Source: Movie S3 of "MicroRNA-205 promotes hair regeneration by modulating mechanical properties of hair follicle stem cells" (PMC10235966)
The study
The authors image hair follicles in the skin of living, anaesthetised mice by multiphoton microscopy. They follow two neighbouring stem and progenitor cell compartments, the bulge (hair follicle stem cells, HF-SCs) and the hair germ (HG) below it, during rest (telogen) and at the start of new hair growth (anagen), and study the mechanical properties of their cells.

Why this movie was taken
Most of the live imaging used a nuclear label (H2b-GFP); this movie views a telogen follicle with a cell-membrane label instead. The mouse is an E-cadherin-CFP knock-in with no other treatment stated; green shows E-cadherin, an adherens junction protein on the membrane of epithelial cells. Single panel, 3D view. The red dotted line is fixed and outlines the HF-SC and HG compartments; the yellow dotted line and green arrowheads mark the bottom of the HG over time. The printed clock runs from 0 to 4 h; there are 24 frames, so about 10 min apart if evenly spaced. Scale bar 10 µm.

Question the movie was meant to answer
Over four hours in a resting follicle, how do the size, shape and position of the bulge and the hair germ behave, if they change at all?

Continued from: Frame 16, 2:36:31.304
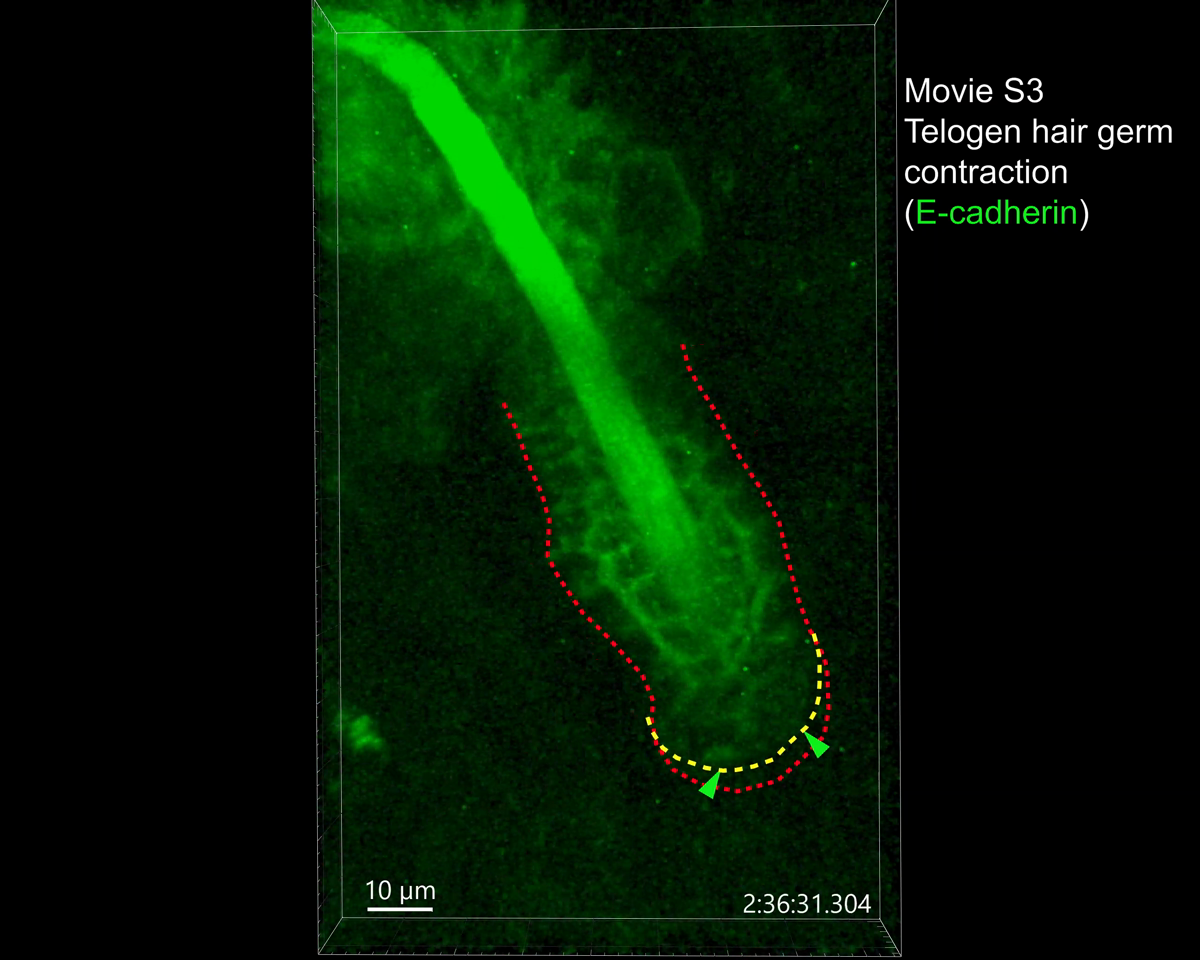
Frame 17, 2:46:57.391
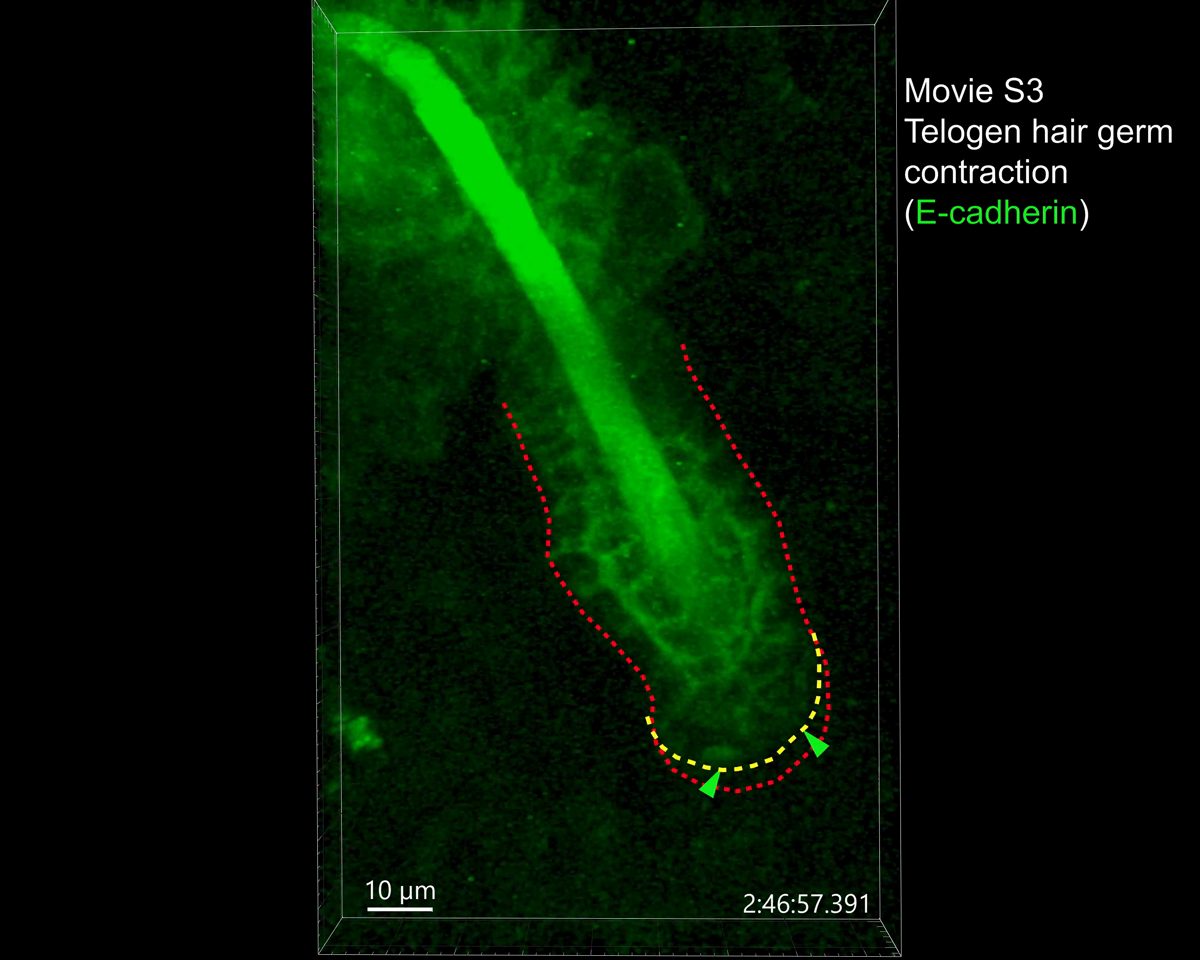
The hair germ is almost still over these ten minutes: the E-cadherin patch inside its tip moves at most about 0.2 µm, within tracking error, and lies about 3.6 µm from its starting place. Ten quiet minutes after a slow creep cannot separate tension balanced by resistance from cells that have remodelled to fit the new shape.

The patch, probably part of a germ cell border, has been traceable just inside the tip since the start. It has moved together with the tip, so it supports the germ's retreat independently of the drawn edge. Borders in the upper germ hold their places too, about 1.6 µm nearer the bulge than at the start. That is less than half the tip's displacement, as expected if the germ itself shortens.

Bulge cells beside the club base remain outlined by E-cadherin in their former places as the background haze lessens. The club hair and bulge mesh hold position, so the germ's displacement remains local, and the bulge still shows no matching contraction.

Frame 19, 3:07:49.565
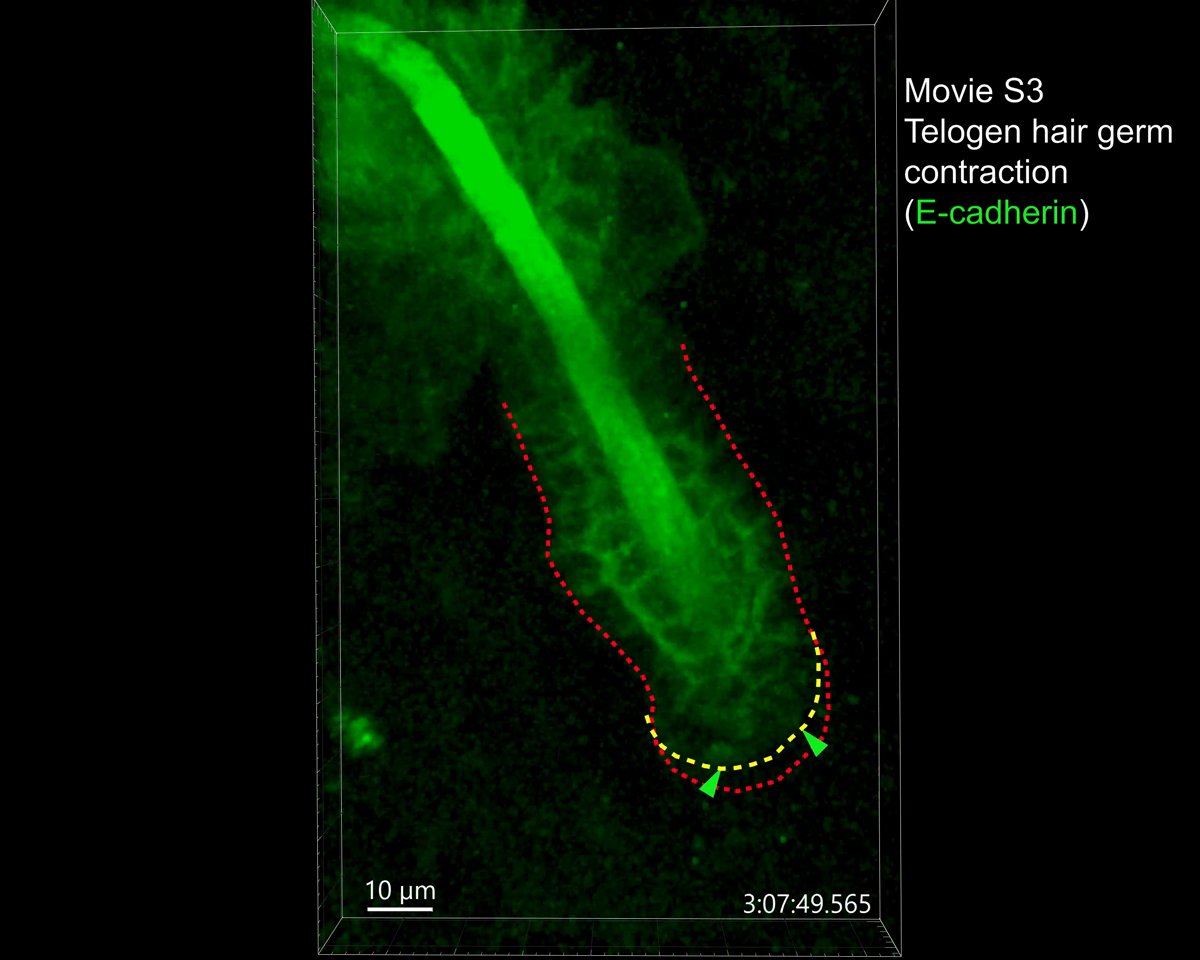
The germ has stopped shortening within the limits of this view. The E-cadherin patch inside its tip moves no more than about 0.2 µm in twenty minutes and lies between 3.5 and 4 µm from its starting place, its furthest point so far. Most of the shortening came in the first hour and three quarters, followed by a slow creep of under 1 µm, and nothing has recoiled. A brief pulse followed by prompt elastic relaxation looks unlikely. Sustained tension and a remodelled cell shape remain equally possible.

The bulge cells beside the club keep the same neighbours: the E-cadherin borders of several rounded cells can be followed throughout, with no visible exchange or gap. The bulge therefore stays stable in arrangement, its base within about 0.7 µm of the start, while the shortened germ remains attached to it.

The patch dims slightly by the end but remains distinct and does not visibly move. Signal or depth could explain this as readily as junction loss, and it does not weaken the patch's value as a landmark.

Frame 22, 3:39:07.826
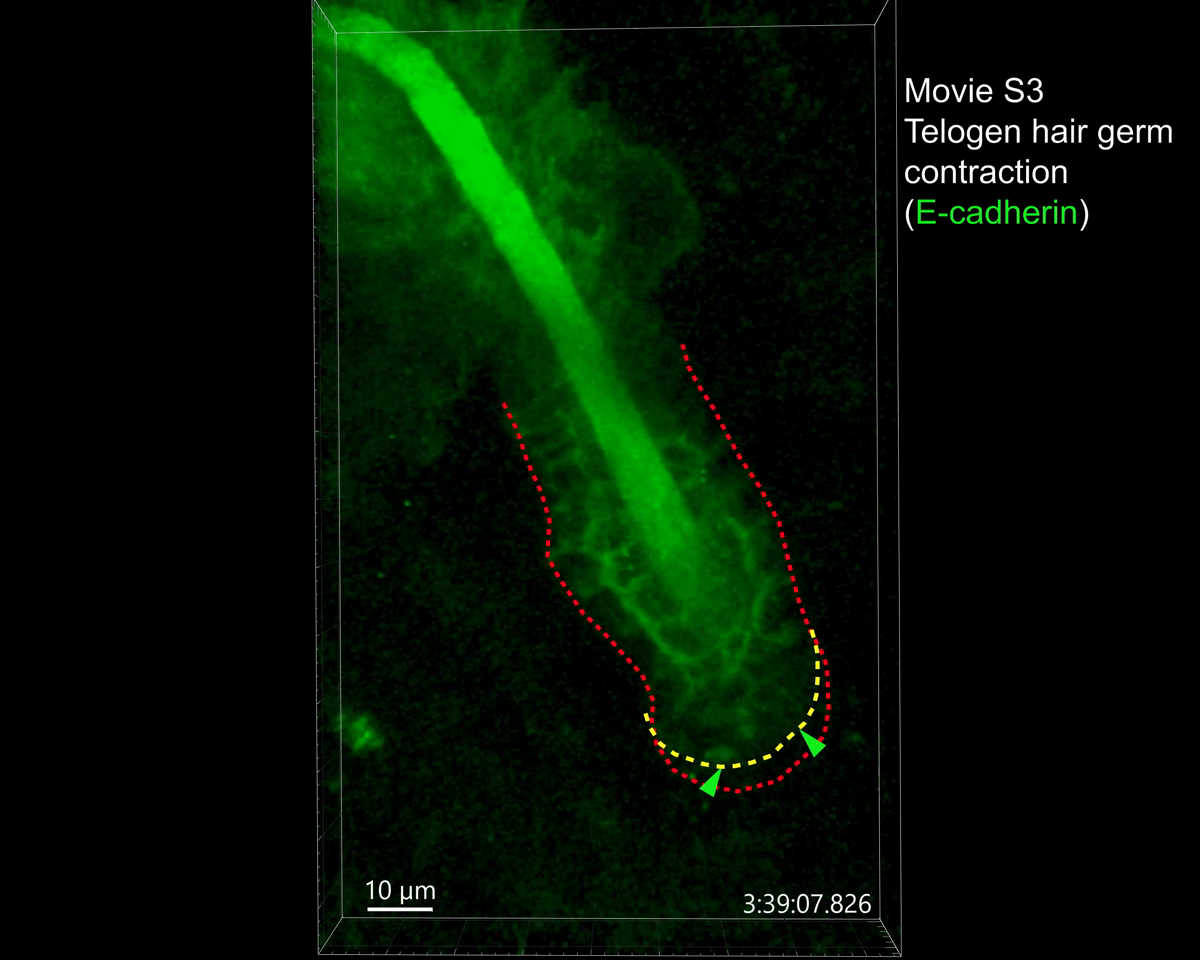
The germ holds its shortened shape and no longer advances. The E-cadherin patch inside its tip stays about 3.5 µm from its starting place and, if anything, eases back by 0.2 to 0.4 µm, close to tracking error. The drawn edge continues its steady advance of about 0.3 µm, which the germ's own borders do not follow. The lean of the tip toward one flank also persists, so the lopsided shape is as stable as the shortening. The slight easing could be the first hint of relaxation, but it is too small to call; a pause near balance between tension and resistance fits equally well.

The bulge keeps its architecture. E-cadherin traces a continuous cup around the club end, probably the inner layer gripping the hair, and short borders higher along one flank probably separate outer stem cells. Signal from the bulge mesh and the sebaceous lobe is somewhat lower, and the club shaft dims as well. An overall signal or depth change is therefore likelier than local junction turnover. No gap opens between bulge and germ.

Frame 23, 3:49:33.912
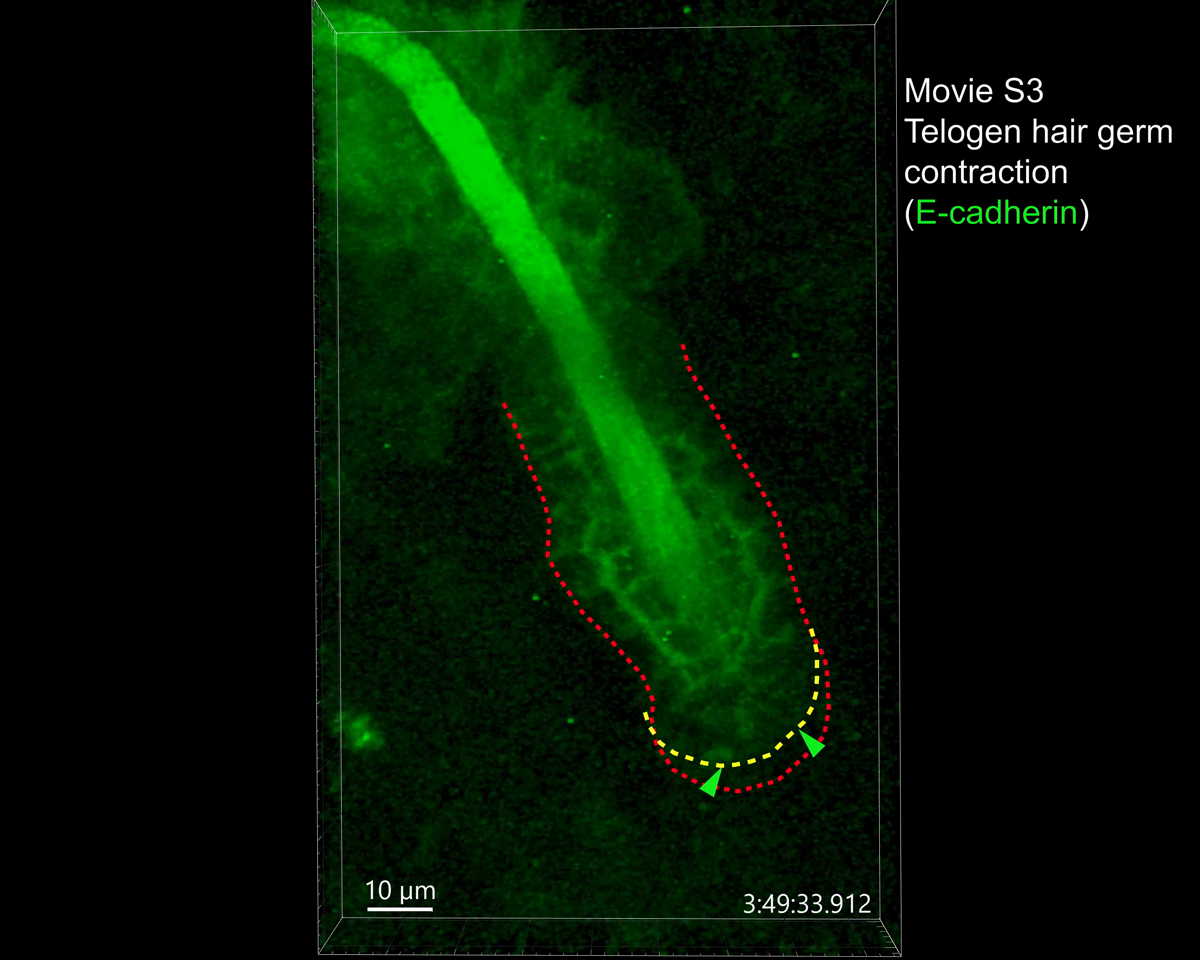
The germ holds its shortened shape over these ten minutes: the E-cadherin patch inside its tip stays in the same place, a little under 3.5 µm from where it began. The drawn edge is still stepping toward the bulge, but the germ's borders show no advance since about 2 h 50 min. The creep has therefore ended, leaving fast shortening, a slower phase and then roughly an hour of rest. Such a course would suit cells that yield under tension until resistance balances it, or tension that fades after the cells have settled, though a gradual tilt or push from the papilla could look similar.

The bulge keeps its place around the club. The E-cadherin strand along one side of the club base persists, while the bottom of the cup is less distinct in a noisier image, so junction loss is not implied. Nearly four hours in, lasting displacement is greatest at the germ's tip, smaller in the upper germ and slight at the base of the bulge.

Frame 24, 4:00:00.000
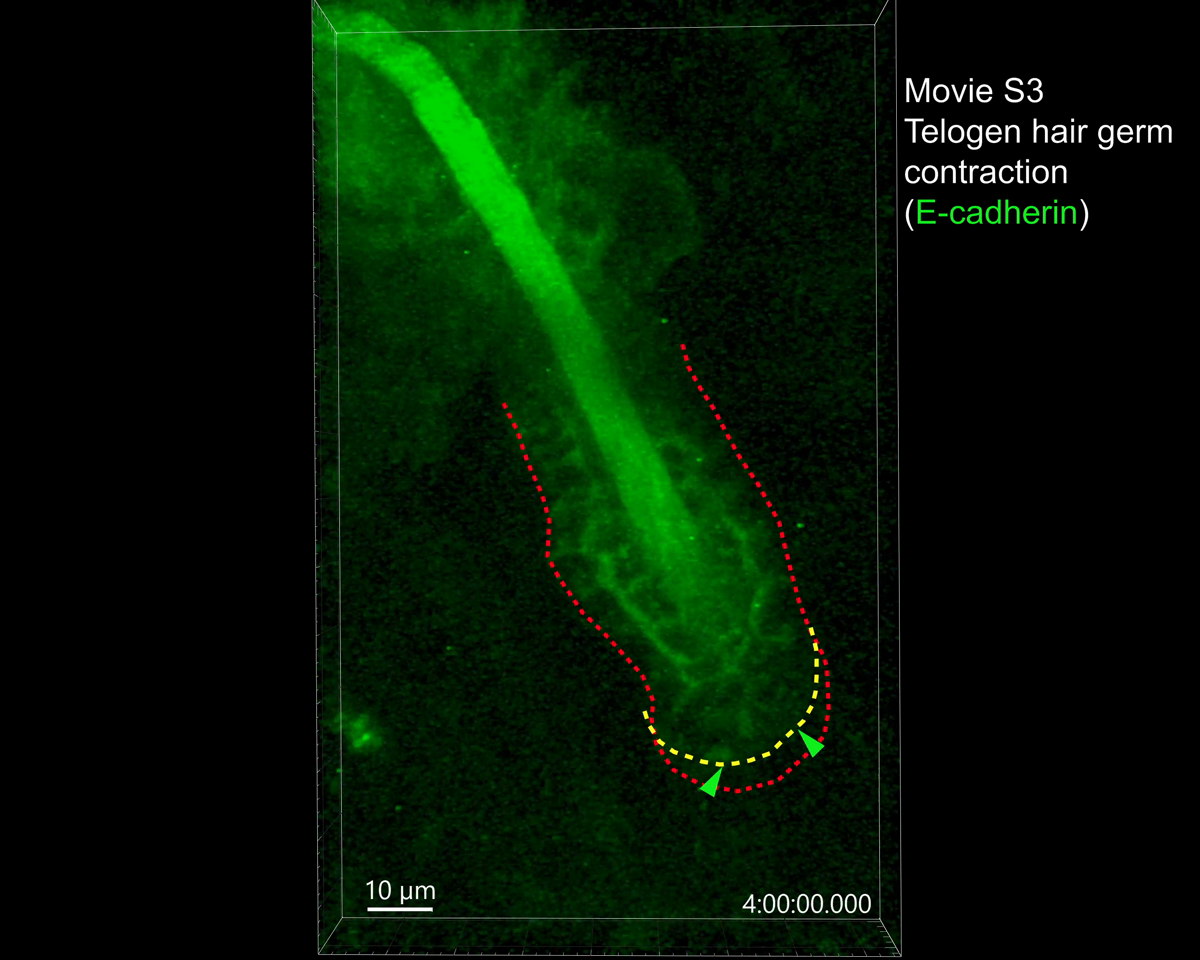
The hair germ ends the four hours still shortened, with no advance and no clear recoil over these last ten minutes. The E-cadherin patch inside its tip rests about 3.3 µm from its starting place and the visible lower edge roughly 4 µm inside the starting outline. After allowing for a rise of about 0.6 µm at the base of the bulge mesh, the germ has lost about a sixth to a fifth of its length below that mesh.

The bulge keeps its architecture. The E-cadherin strand beside the club base and the rounded cells along the club remain in their places, and the mesh stays joined to the germ's fainter borders, so the cells still appear coupled.

In this resting follicle, then, the bulge nearly holds its shape and position while the germ shortens, quickly at first, then slowly, and finally comes to rest with its tip leaning to one side. The authors call this contraction, and actomyosin tension acting through intact junctions is a plausible cause. The movie shows the displacement but not the force, so papilla pressure or a tilt of the germ remains possible.

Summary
A telogen follicle's bulge stem cells grip the club hair, with the hair germ joined below. E-cadherin couples neighbouring cells, so contractile tension could pass through their borders. Over four hours the bulge mesh keeps recognisable cells and borders around the club, while the germ's tip moves toward the bulge. An E-cadherin patch just inside the tip travels about 2.3 µm by 1 h 13 min, nearly 3 µm by 1 h 44 min and about 3.6 µm by 2 h 50 min. It then stops and may ease back by a few tenths of a micrometre. The germ loses about a sixth to a fifth of its length below the mesh.

The drawn edge cannot give these kinetics: it is a single shape slid along in two steady phases, with an abrupt change at 1 h 13 min, and it goes on advancing after the germ has stopped. The tissue instead decelerates gradually. Displacement is graded, about 0.6 µm at the base of the bulge mesh, 1.5 µm in the upper germ and over 3 µm at the tip, which points to shortening within the germ. Its tip also leans about 2 µm to one side. Actomyosin contraction is plausible, but papilla pressure or tilt of the germ remains possible.

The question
The movie answers partly. The bulge shows no change in cell arrangement and at most about 0.7 µm of movement at its base: its E-cadherin borders match at 0:00, 1:13 and 4:00, although its outer margin is not retraced. The germ retracts toward it, fast until 1:13, more slowly until about 2:50, then rests without clear relaxation. It does not widen in this view. A rigid tilt of the whole follicle would not concentrate the change in the germ, but bending of the germ in depth could. The sebaceous lobe shifts by about 1.5 µm and changes appearance around 2:00, so some tilt or depth change did occur. The volume is not measured here; for another telogen follicle with labelled nuclei (Movie S1) the authors report about 30% loss of germ volume. One follicle cannot establish how general this is.

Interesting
First, the germ's displacement slows and stops without clear reversal. This could mean tension balanced by resistance, or cells that have remodelled; confidence is moderate for the kinetics, low for the cause. In another telogen follicle followed for six hours (Movie S2) the authors describe pulses of contraction and enlargement, so this could be one contracting phase of a longer cycle. Longer imaging, myosin inhibition and laser cuts measuring recoil, early and late, would test these.

Second, E-cadherin outlines cells around the club more strongly than germ cells. Different junction composition could make the germ more deformable, but depth also weakens signal. Confidence is moderate for the contrast, low for its meaning. Depth-corrected E- and P-cadherin staining, with stiffness measurements, would test it.

Third, the germ shortens unevenly, leaning to one side, without obvious widening or a gap opening beside the bulge. Its cells could lose volume, extend in depth or rearrange; confidence is moderate for the lean, low for the cell behaviour, because few germ borders are traceable. Membrane-labelled 3D segmentation would measure cell shape and volume, and a labelled dermal papilla would show whether it follows or pushes the germ.

